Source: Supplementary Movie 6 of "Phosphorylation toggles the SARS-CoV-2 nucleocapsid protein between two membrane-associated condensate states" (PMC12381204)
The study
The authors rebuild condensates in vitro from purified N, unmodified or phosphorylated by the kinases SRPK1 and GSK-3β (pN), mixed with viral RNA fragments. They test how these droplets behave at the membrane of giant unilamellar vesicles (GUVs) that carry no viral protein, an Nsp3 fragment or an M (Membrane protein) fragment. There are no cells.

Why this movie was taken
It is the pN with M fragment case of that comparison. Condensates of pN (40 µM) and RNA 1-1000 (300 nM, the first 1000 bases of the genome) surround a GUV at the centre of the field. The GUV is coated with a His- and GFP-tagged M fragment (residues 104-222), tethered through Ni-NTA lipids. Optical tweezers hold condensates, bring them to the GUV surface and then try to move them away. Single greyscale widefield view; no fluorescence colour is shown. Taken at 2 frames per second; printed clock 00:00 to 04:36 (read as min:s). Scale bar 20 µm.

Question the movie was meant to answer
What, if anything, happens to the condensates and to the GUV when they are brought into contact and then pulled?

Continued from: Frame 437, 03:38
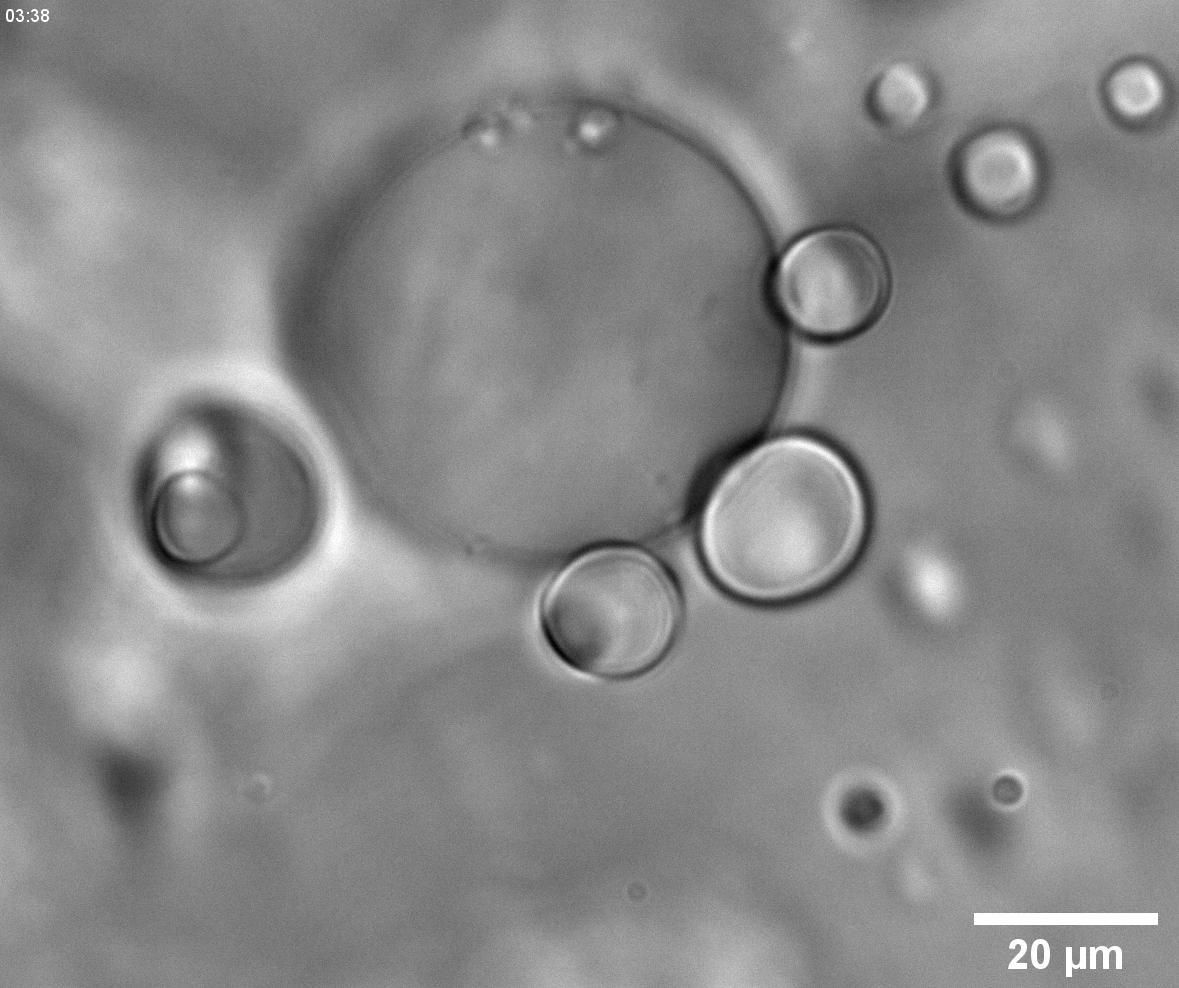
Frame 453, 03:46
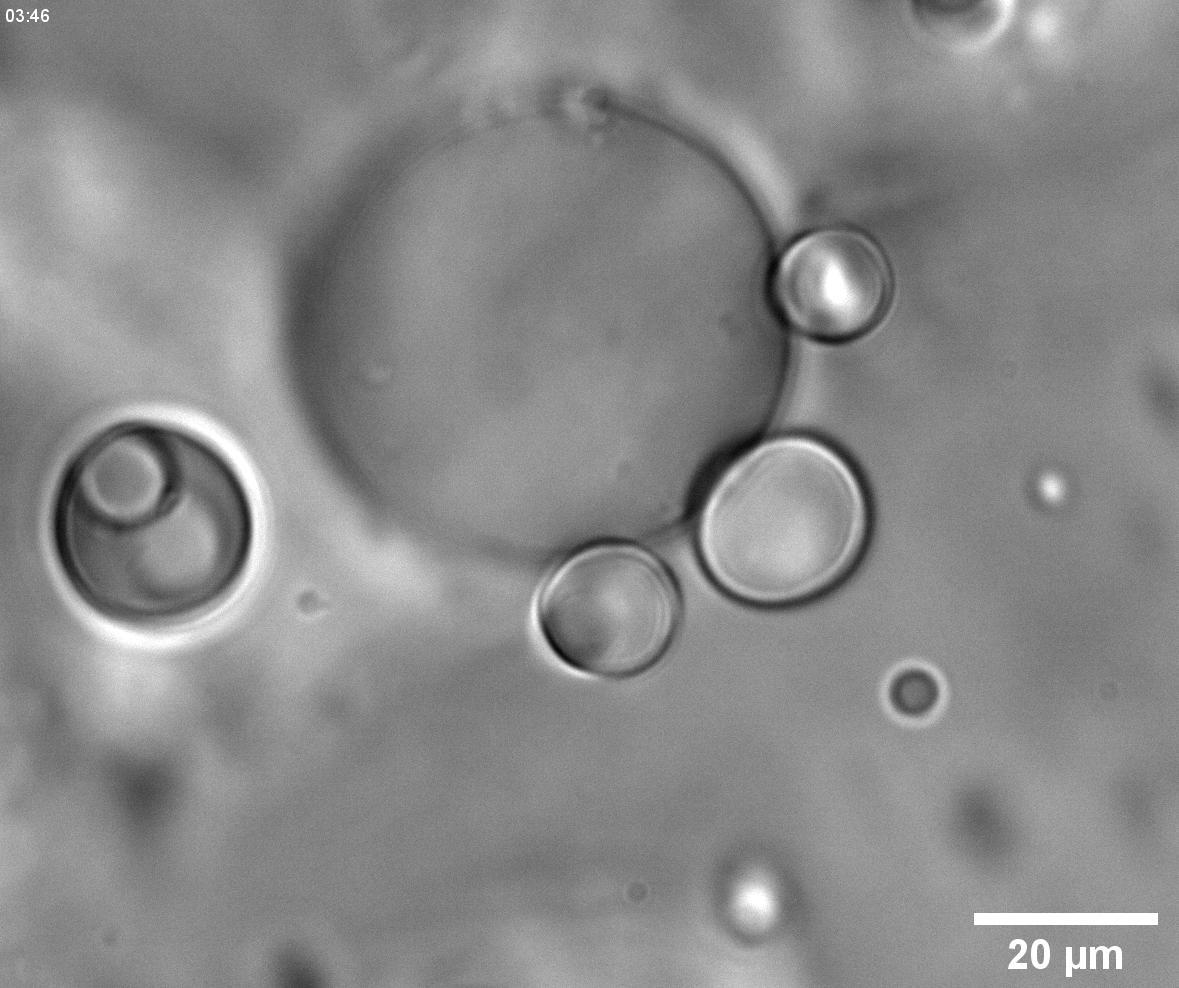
The composite body now separates clearly from the M-coated GUV, which resolves the uncertainty left at 03:27 and 03:38. It stays at or very near the rim until about 03:42, edges outward over the next two seconds, then jumps roughly 6 µm by 03:46, leaving a gap of about 8 µm. The trap probably pulls it. The vesicle keeps its smooth arc, with no visible tether, so any pN-M attachment was weak enough to break without drawing out membrane. A diffuse bright patch beside the rim was there beforehand and need not be residue. The freed body is nearly circular. Its two inclusions shift position but remain distinct, consistent with rotation and a persistent internal boundary.

The upper right condensate probably captures a droplet: a defocused one drifts to its edge by 03:43, and a bright patch then persists within its outline. Without obvious growth, docking above or below it remains as likely as fusion. The other two contacts hold, untested in this interval.

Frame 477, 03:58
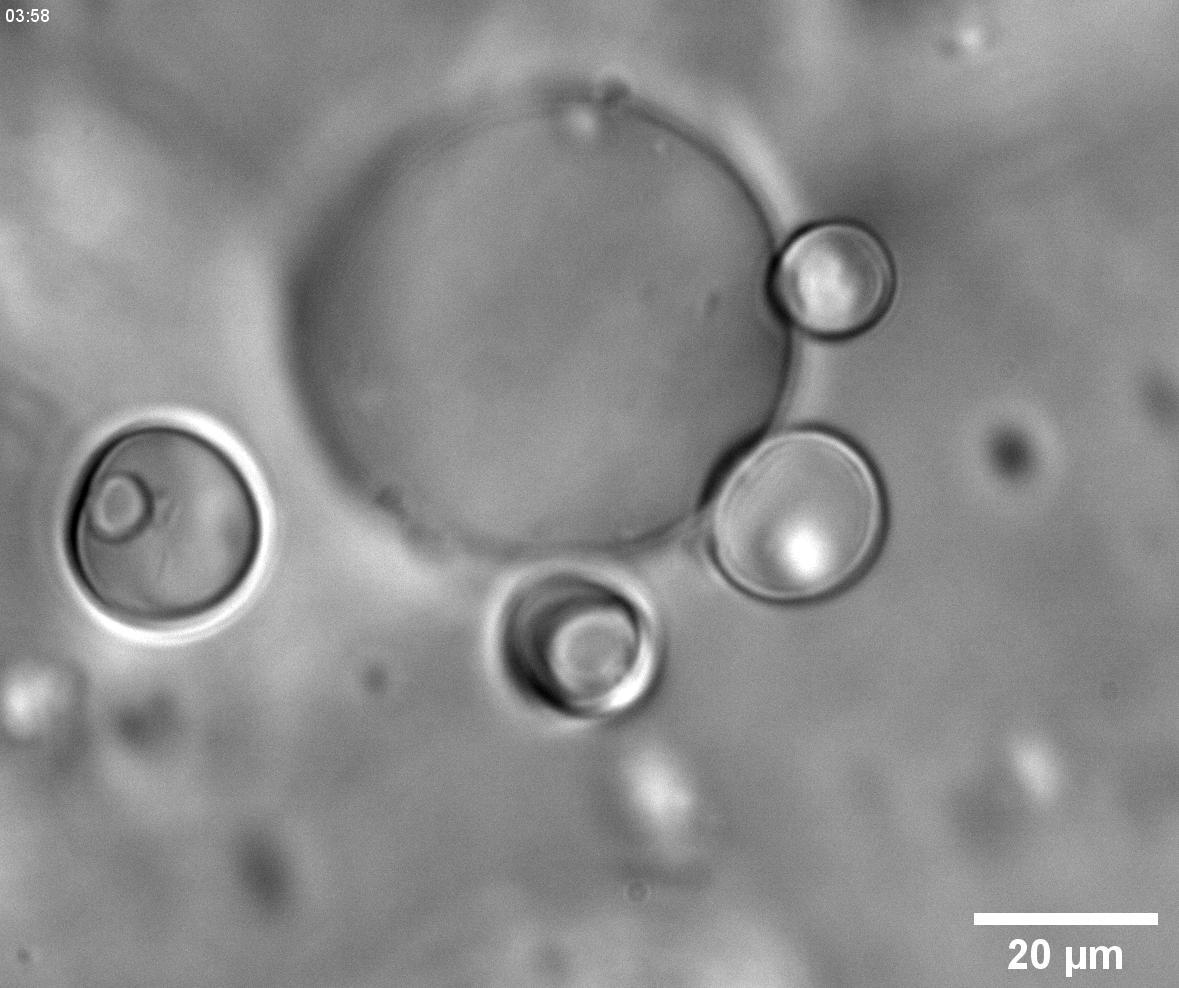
The lower pN-RNA condensate separates again from the M-coated GUV, as it did before 00:20 and before 01:22, but this time after more than two minutes of contact. Between 03:48 and 03:50 it moves about 4 µm outward and reverses contrast, indicating a depth change too. The membrane keeps a smooth arc without a visible tether, so long contact and repeated captures of material have not built a lasting bond.

Off the membrane it takes on another condensate. A droplet about 11 to 12 µm wide comes in fast, touches it at 03:54, and by 03:56 is a round inclusion within its outline, probably drawn in by the same trap. The outline barely grows, so stacking along the line of sight or incomplete fusion fits better than complete merging. Round inclusions in the older composite could have the same origin.

In that older composite, one inclusion looks smaller and the other fades, while the outer outline hardly changes size. Tilting or refocusing of stacked bodies could produce this as well as slow coalescence, so mixing is not shown. The lower right condensate gains a bright patch after a small droplet arrives, then shifts slightly outward, still touching.

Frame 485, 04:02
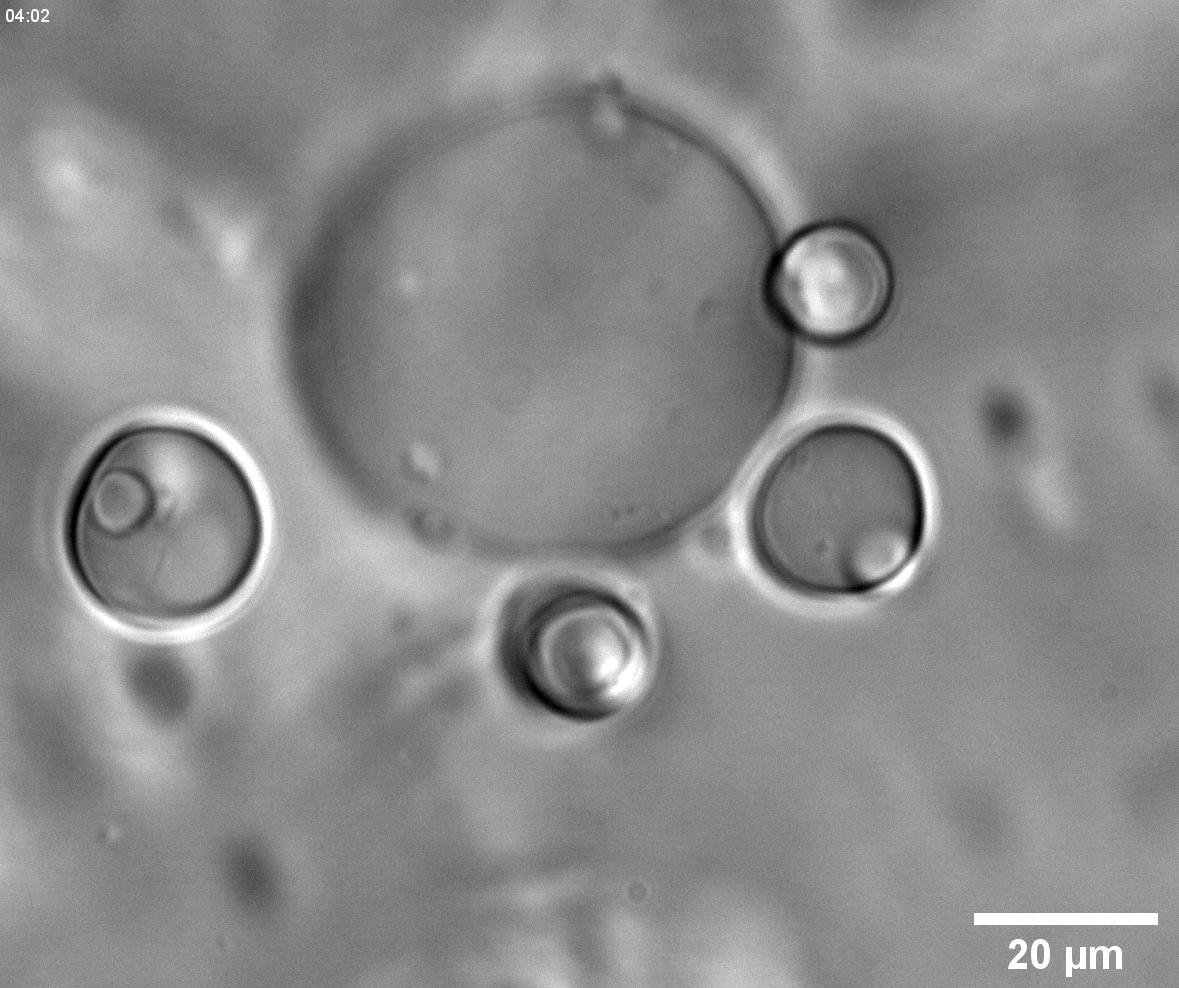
The lower right pN-RNA condensate, the merged body, now comes off the M-coated GUV, so neither fusion nor about two minutes of broad contact has locked it on. Within about half a second of 03:58 its contrast reverses and its dark contact zone vanishes, indicating a depth change. It then moves outward more slowly, ending about 4 µm from its start with an apparent gap of 2-3 µm. A trap pull is likely, and weak or absent pN-M binding would explain the clean release. The membrane keeps its arc. A small faint body remains in the gap, but it was beside the contact beforehand, so it need not be residue or a tether.

The bright patch resolves into a small round inclusion at the edge away from the GUV, probably a captured droplet not yet fused. In the lower condensate the inclusion becomes more centred, consistent with stacking. The older composite's small inclusion no longer looks smaller from frame to frame, so it gives no sign of steady mixing. Only the upper right condensate still overlaps the rim.

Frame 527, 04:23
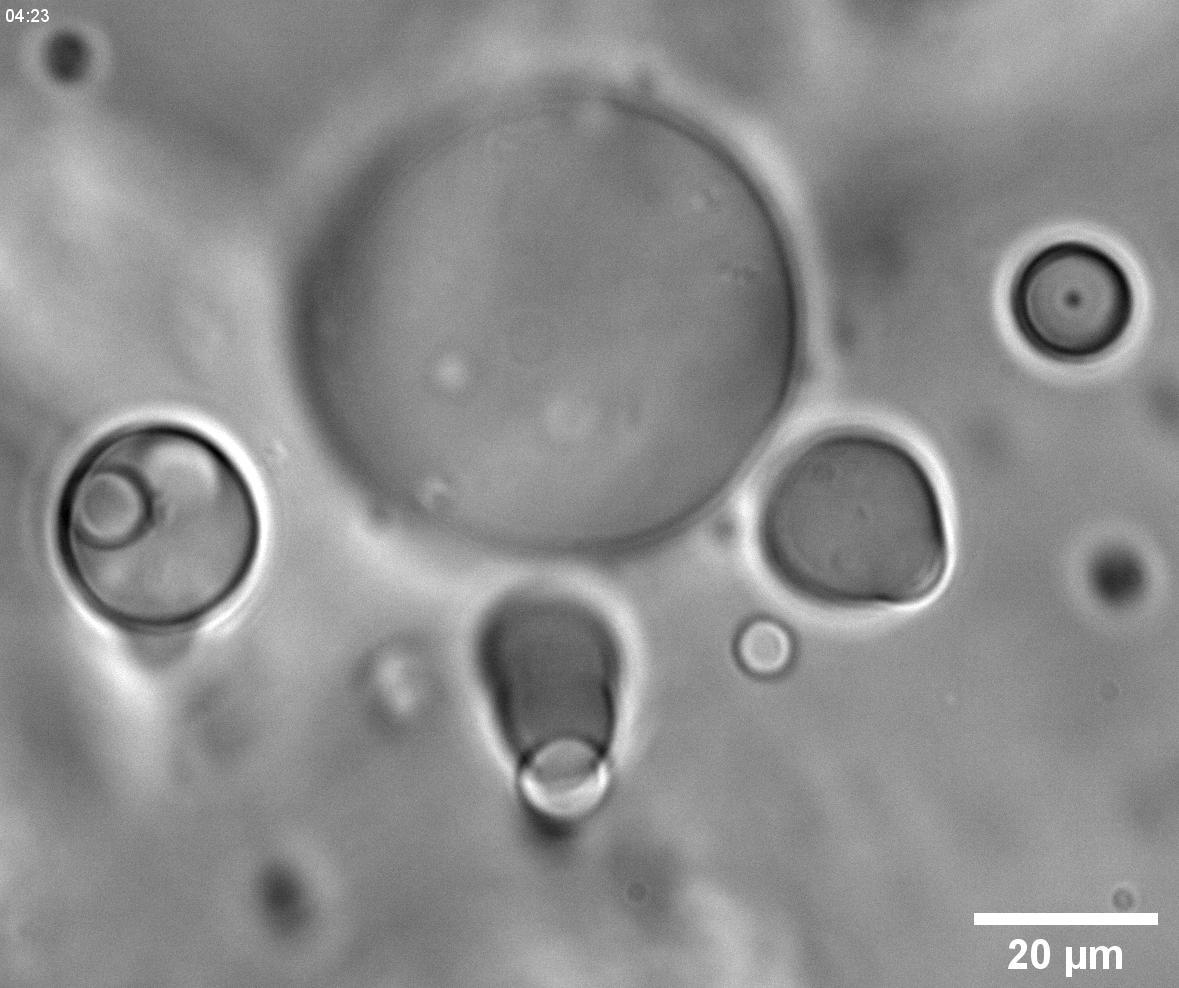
The last pN-RNA condensate now leaves the M-coated GUV, so all four long-held bodies have separated without visibly remodelling the membrane. The upper right droplet keeps its contact until 04:15, is just off the flank with reversed contrast by 04:16, and by 04:19 sits some 25 µm away, where it stays, as a trap pull would produce. On the way it shows a pear shape up to about 18 µm long, its narrow end leading and its blunt end, already free, facing the GUV. It is round again within about half a second as it nears its stop. Stretching by adhesion would have narrowed the GUV side, so a stack of captured droplets tilted by drag fits better. It had grown from about 7 to 12 µm through such captures. Roughly three minutes of contact left no tether, though faint specks near the rim leave slight residue possible.

The droplet captured by the lower right condensate bulges out as a bud at about 04:07-04:11, then sinks back to leave a blunt corner. Partial fusion or rotation would both fit. The lower composite, compact until 04:22, abruptly becomes a body about 25 µm long with a round droplet at its outer end. So sudden a change also points to a stack turned sideways, not to flow. The older composite keeps distinct inclusions.

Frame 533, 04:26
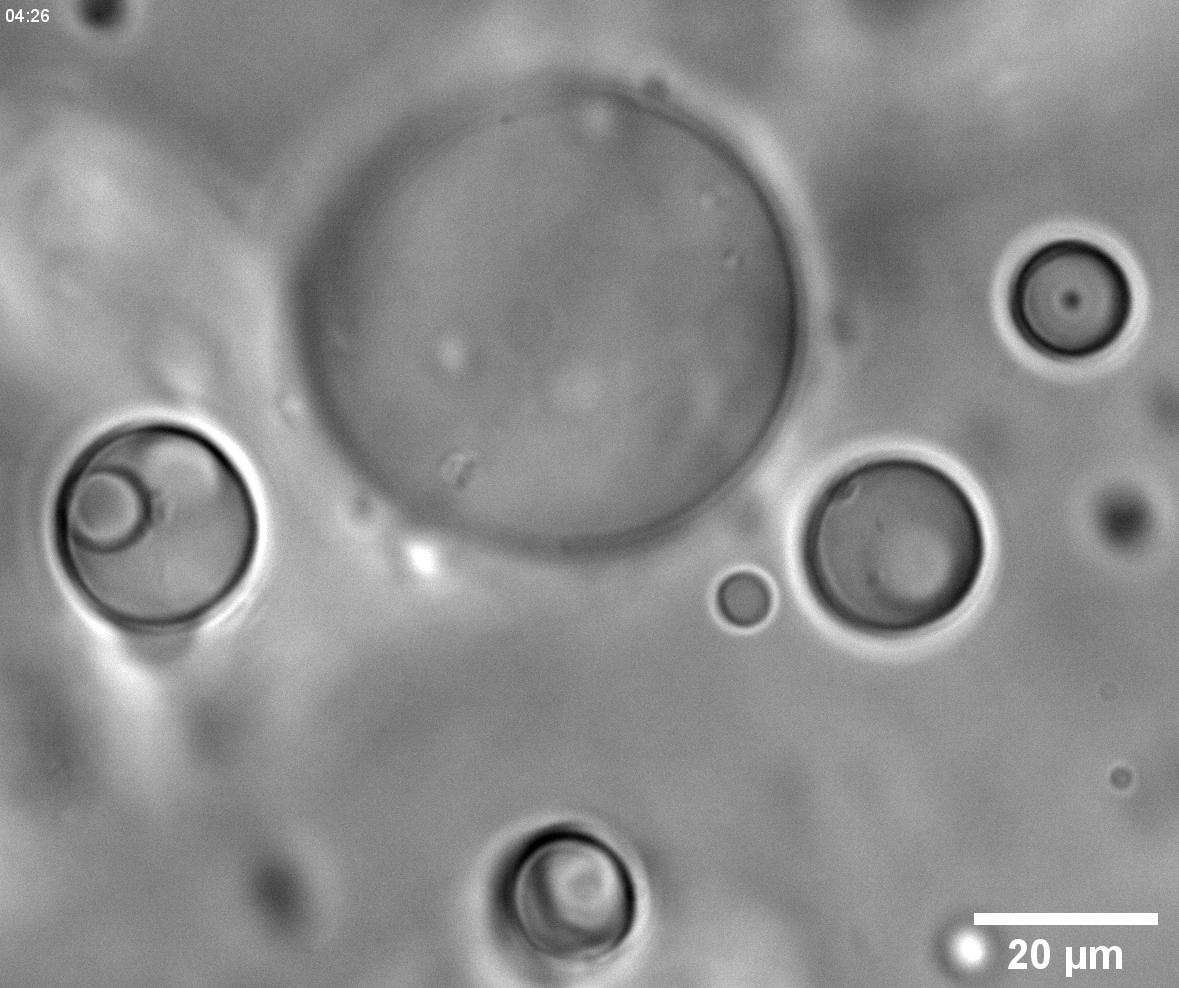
The lower pN-RNA composite is drawn well away from the M-coated GUV, and its change of shape looks like reorientation of a stack, not flow of the condensate. The droplet at its outer end leads and nearly stops by 04:24. The body behind keeps closing at roughly 13 µm/s, and by 04:25 the 25 µm form has become a compact outline about 14 µm wide with nested rims. Earlier mergers took tens of seconds, so fusion this fast is unlikely. The trap probably pulled the leading droplet while drag tilted the rest, which swung back in line once the pull stopped. The upper right condensate did much the same when it was pulled, so bodies that look single in projection may be stacked in depth.

The lower right condensate moves about 5 µm outward. Its blunt corner gives way within about a second to a round outline containing a pale patch, so the captured droplet probably rotated out of profile and need not have fused.

The GUV keeps a smooth rim with no visible tether as the gaps widen to about 30 and 9 µm, again consistent with weak or absent attachment. The older composite and upper right condensate stay put.

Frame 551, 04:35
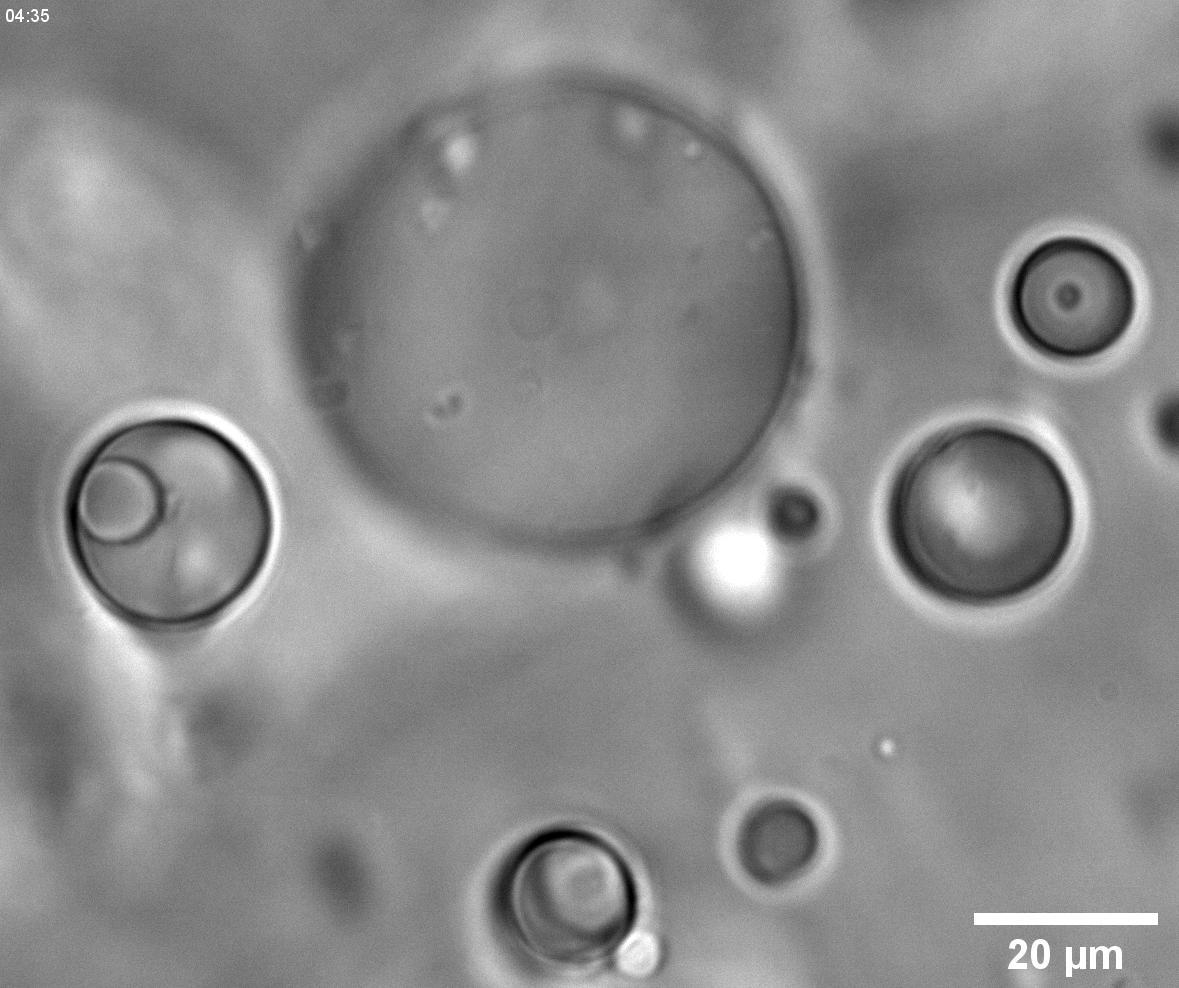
The pN-RNA condensates end the movie detached from an M-coated GUV that keeps its round outline, so pulling leaves no visible tether or lasting dent. The lower right condensate goes farther, probably in its trap: it moves about 5 µm by 04:29, pauses, then shifts about 8 µm between 04:33 and 04:35, widening its gap to roughly 15 µm. The other three stay clear, again consistent with weak or reversible pN-M attachment, though no force is measured.

A defocused droplet overlaps the moving condensate from 04:33. It keeps roughly the pace of free droplets, so capture is unproven. A small droplet reaches the lower composite by about 04:32 and stays, probably docked or trapped. The nested inclusions persist, so fusion remains incomplete.

Another droplet crosses the GUV's projection without stopping, probably at another depth. Dark material creeps about 12 µm along the lower left rim; it may be attached to a fluid or turning membrane, or simply carried by flow.

